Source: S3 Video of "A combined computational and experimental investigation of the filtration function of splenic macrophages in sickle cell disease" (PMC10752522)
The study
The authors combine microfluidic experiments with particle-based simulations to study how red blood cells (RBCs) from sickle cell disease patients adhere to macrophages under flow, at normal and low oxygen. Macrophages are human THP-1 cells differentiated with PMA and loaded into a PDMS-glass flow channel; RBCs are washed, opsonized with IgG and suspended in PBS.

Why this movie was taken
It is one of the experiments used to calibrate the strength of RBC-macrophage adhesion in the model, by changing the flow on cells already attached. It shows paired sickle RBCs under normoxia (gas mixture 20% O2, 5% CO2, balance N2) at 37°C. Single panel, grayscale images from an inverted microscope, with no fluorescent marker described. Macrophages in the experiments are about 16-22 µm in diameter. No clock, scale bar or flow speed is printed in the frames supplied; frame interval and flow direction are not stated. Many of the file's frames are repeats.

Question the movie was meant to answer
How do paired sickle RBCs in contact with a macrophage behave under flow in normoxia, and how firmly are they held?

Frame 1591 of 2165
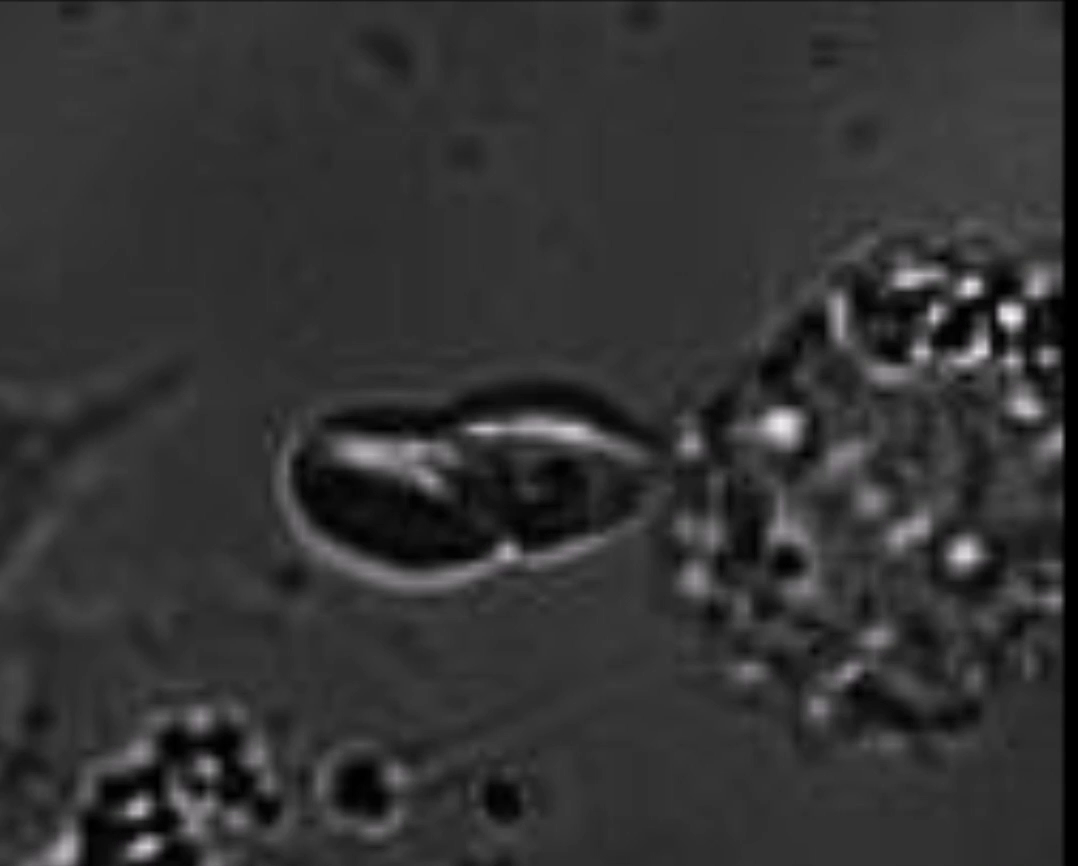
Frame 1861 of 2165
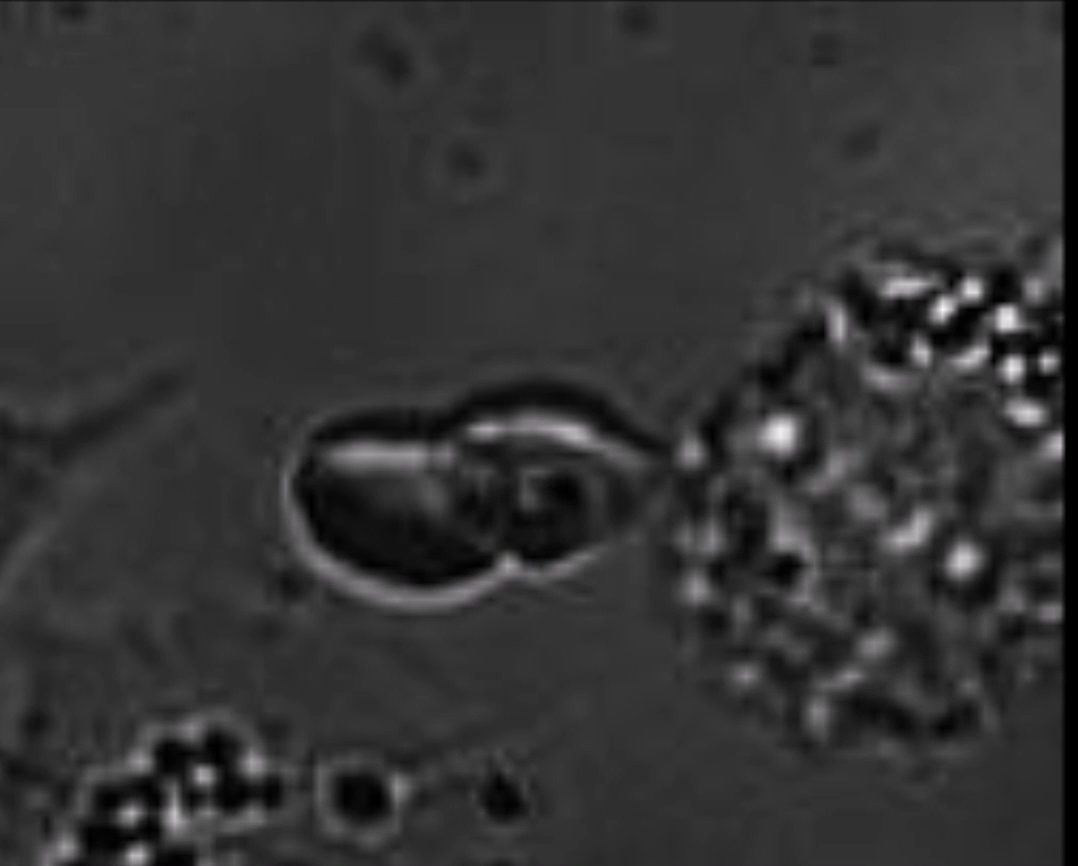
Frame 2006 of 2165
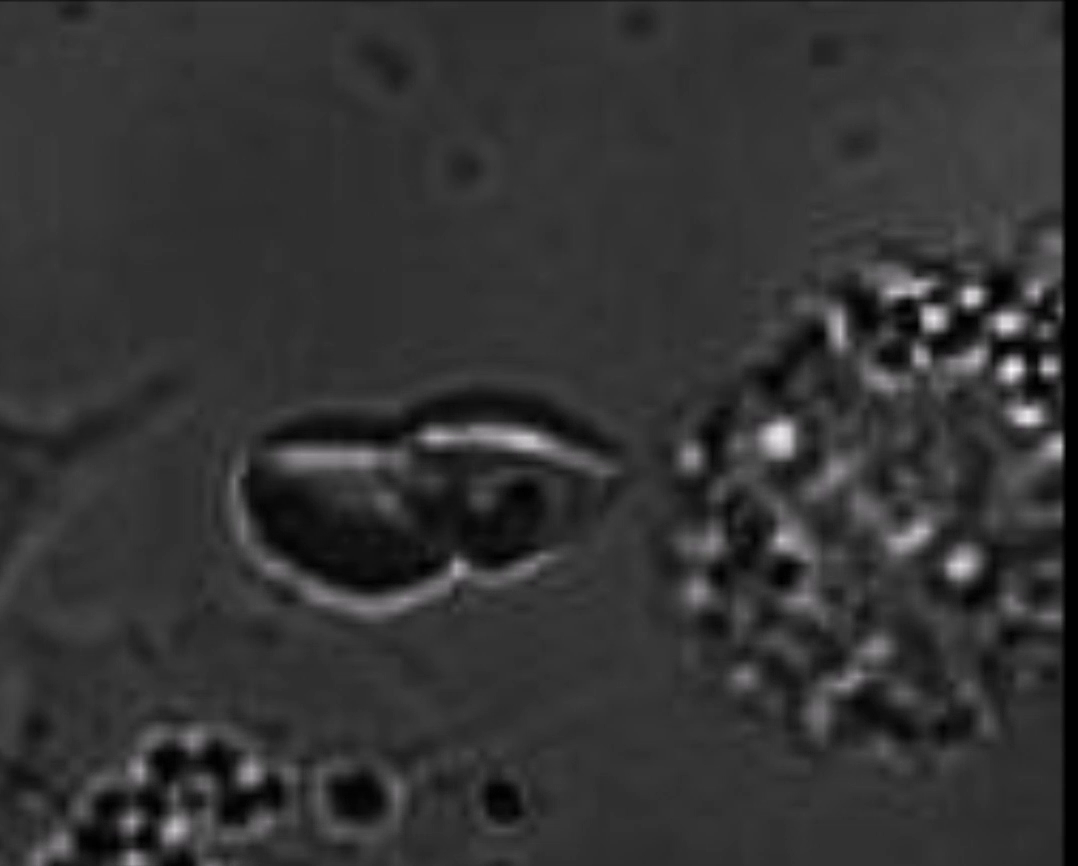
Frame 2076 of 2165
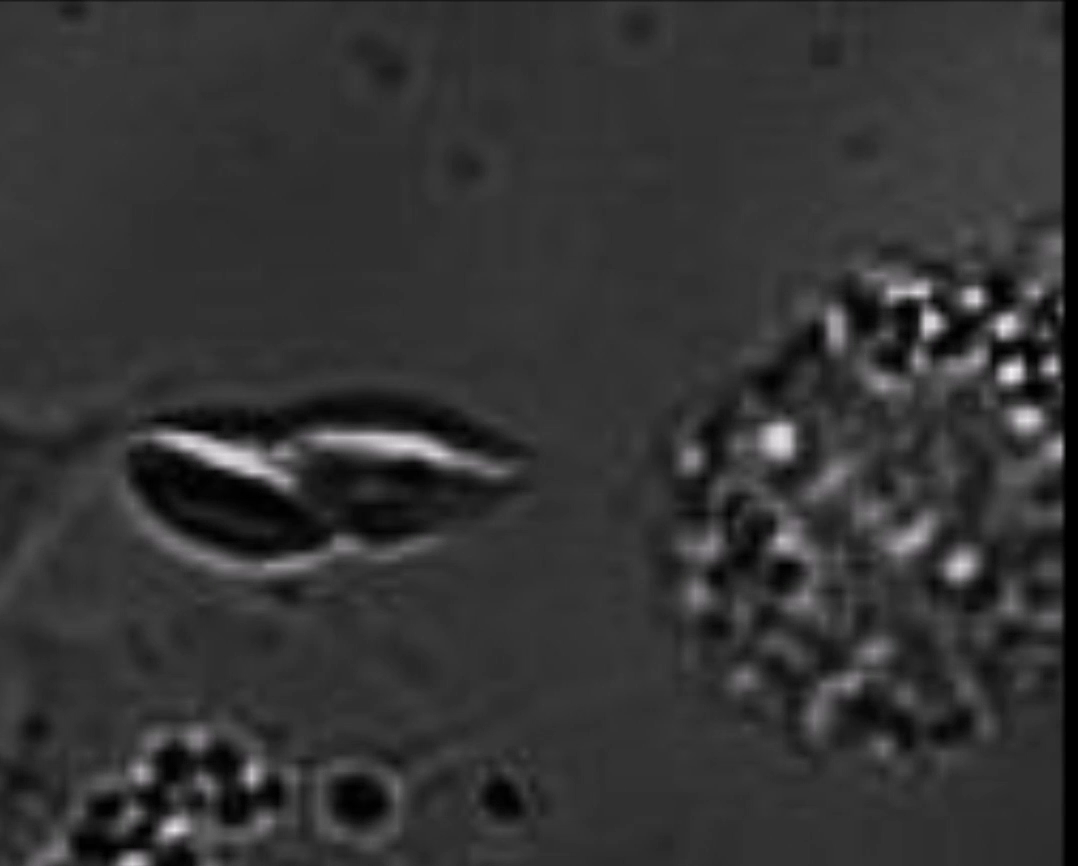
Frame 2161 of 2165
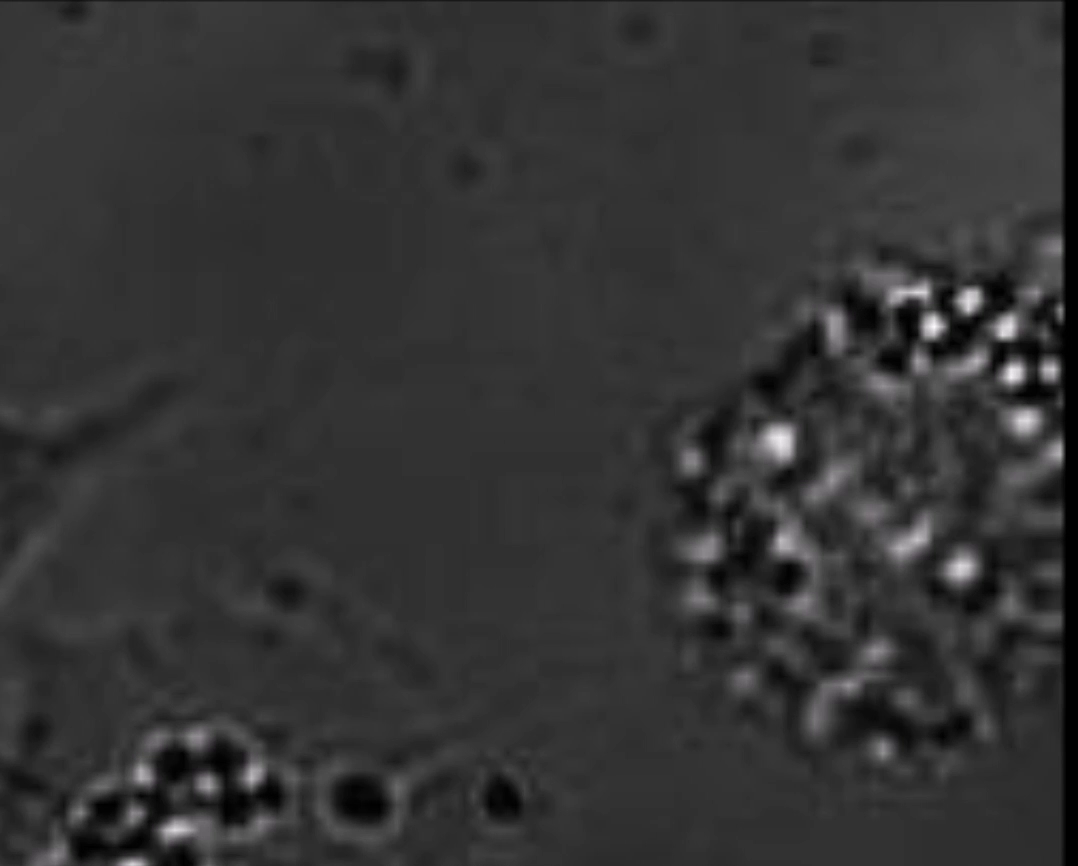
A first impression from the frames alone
The pair is longest and most pointed after it has visibly left the macrophage, suggesting an unresolved load-bearing tether. Seen: after the second slip a clear gap opens, yet the inner cell keeps a sharp tip toward the macrophage. The pair creeps, accelerates and then vanishes. Rough contact-sheet measurements make it about a tenth longer at 2076-2099 than during the attached hold near 1111. Known: a released elastic red cell should lose its taper and shorten, and red cells can form thin membrane tethers under shear. Inference: tension still crosses the gap through a tube below resolution, and the final jump is its rupture. If so, adhesion lifetime and strength include tether growth, which a model with direct bonds only would misassign to bond stiffness.

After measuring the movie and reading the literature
Red cell pair lingers stretched after leaving macrophage
In one filmed event, a pair of sickle red cells that had visibly pulled away from a macrophage stayed long and pointed, crept slowly across a gap of several micrometres and then vanished within about one camera frame, as if something were still holding it, although no thread could be detected.

No thread was detected in the gap, so the proposed tether is an inference from how one pair of cells moved. The count is one event in one movie.

What is seen is unusual enough to check. Around frame 1953 the pair slips, its outer end jumping about 35 px, and a gap opens. For about 26 further unique images it creeps downstream with its trailing tip still facing the macrophage. On the bright rim it is about 358 px long in the firm hold at 1113, about 390 after the slip and 403 at 2061-2109, a 13% gain. Nearly half appears at the slip, when the tip emerges from the macrophage's fringe, so the real stretch may be smaller. The taper was already there before the slip, and tip angle was not measured, so 'most pointed' is by eye.

Speed rises from 2 to 5 to 15 px per unique image, then to about 38 and 57, and then the pair is absent. That fits a restraint failing, but the rise is progressive and the pair narrows as it speeds up, so faster local flow may contribute. A small upstream shift at 1985-1993 could be recoil, but it is a single step. The only other real detachment viewed, a normal cell in S1, leaves rounded and without a tip, yet also accelerates. It is one cell of another kind and no proper control for a sickle pair.

The line search was the decisive test available. The darkest true line was -0.93 grey levels, and 5 of 24 false starts were darker. An injected line of -2 levels stood just above that background. A thinner or fainter tube is not excluded. Sticking to the glass under the tip would give much the same motion. Neither a stop of flow nor imaging of the contact is available, so tether to macrophage (about 0.5) and glass adhesion (about 0.3) remain unseparated.

The source paper, in the parts read, uses the movie for a detachment speed near 1000 µm/s and models bonds up to 0.75 µm. Figs 3-6, S1 Text and S5 Text were not opened. Shear-grown tethers on red cells held at a point have been known since 1973 and are reviewed, with a splenic proposal, in PMC8228733. What remains is a possible new setting for known physics. Its practical point holds for this event only: the gap opened well before the pair was carried off, so the moment chosen as detachment matters.

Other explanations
1. Adhesion or friction with the glass under the trailing tip: about 0.3. It predicts the same taper, slow creep and sudden release. Staying in line with the macrophage does not exclude it, since flow runs that way too; the pause near 1985-2005 would suit it.
2. Free cells speeding up as they leave the macrophage wake, with shape set by flow: about 0.15. For: the free S1 cell also accelerates and turns edge-on, and the S3 pair narrows as it speeds up. Against: S3 creeps for about 26 unique images without losing its taper. S1 and S3 differ in cell type, number and possibly frame rate and flow.
3. Intrinsic pointed shape, edge-on projection or changing overlap of the two cells, as a contributor to length and taper (about 0.3, not exclusive). For: taper predates the slip. Against: the inner cell looks rounded before 865 and narrow attached frames are shorter.
4. Frame blending could make the final ghost image (not excluded); it cannot make the 150-frame creep.

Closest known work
Nearest opened: PMC8228733 (passages). It reviews Hochmuth et al. 1973: red cells stuck to glass at a point form evaginations and tethers that lengthen steadily above about 1.5 dyn/cm2, and proposes tethering of adhered cells in splenic flow. Same: red cell, point attachment, shear, proposed thread growth. Differs: there a tether is seen, on glass; here none is seen and the partner is a macrophage. What is left as new is only the setting: an opsonized sickle pair apparently held after a visible gap.
PMC10299353 (opened, passages): review linking adhesion, shear and tethers to splenic clearance; no such event.
PMC9963977 (opened, passages): related macrophage chip study; reports dislodging of heated cells in faster flow; no tether passage returned.
PMC10032539 (not opened, listing): membrane nanotubules hold trypanosomes under flow.
PMC10312537 (not opened): preprint of the source.

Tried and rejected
Averaged gap images, row profiles and a matched line filter with injected controls: no thread above background. A faint dark band in one average was dropped because false lines were darker. First segmentation merged pair and macrophage when attached, so the bright rim was used, itself imperfect when the tip touches the margin. S1 tracking was poor because the macrophage changes; S1 was judged by eye and with rough edges. S5's change near 3628 is a dark frame with a view or focus change, not a detachment. Tip angle and separate cell lengths were not reliably measured. A final closer view of S1 did not run because the calls were used up.

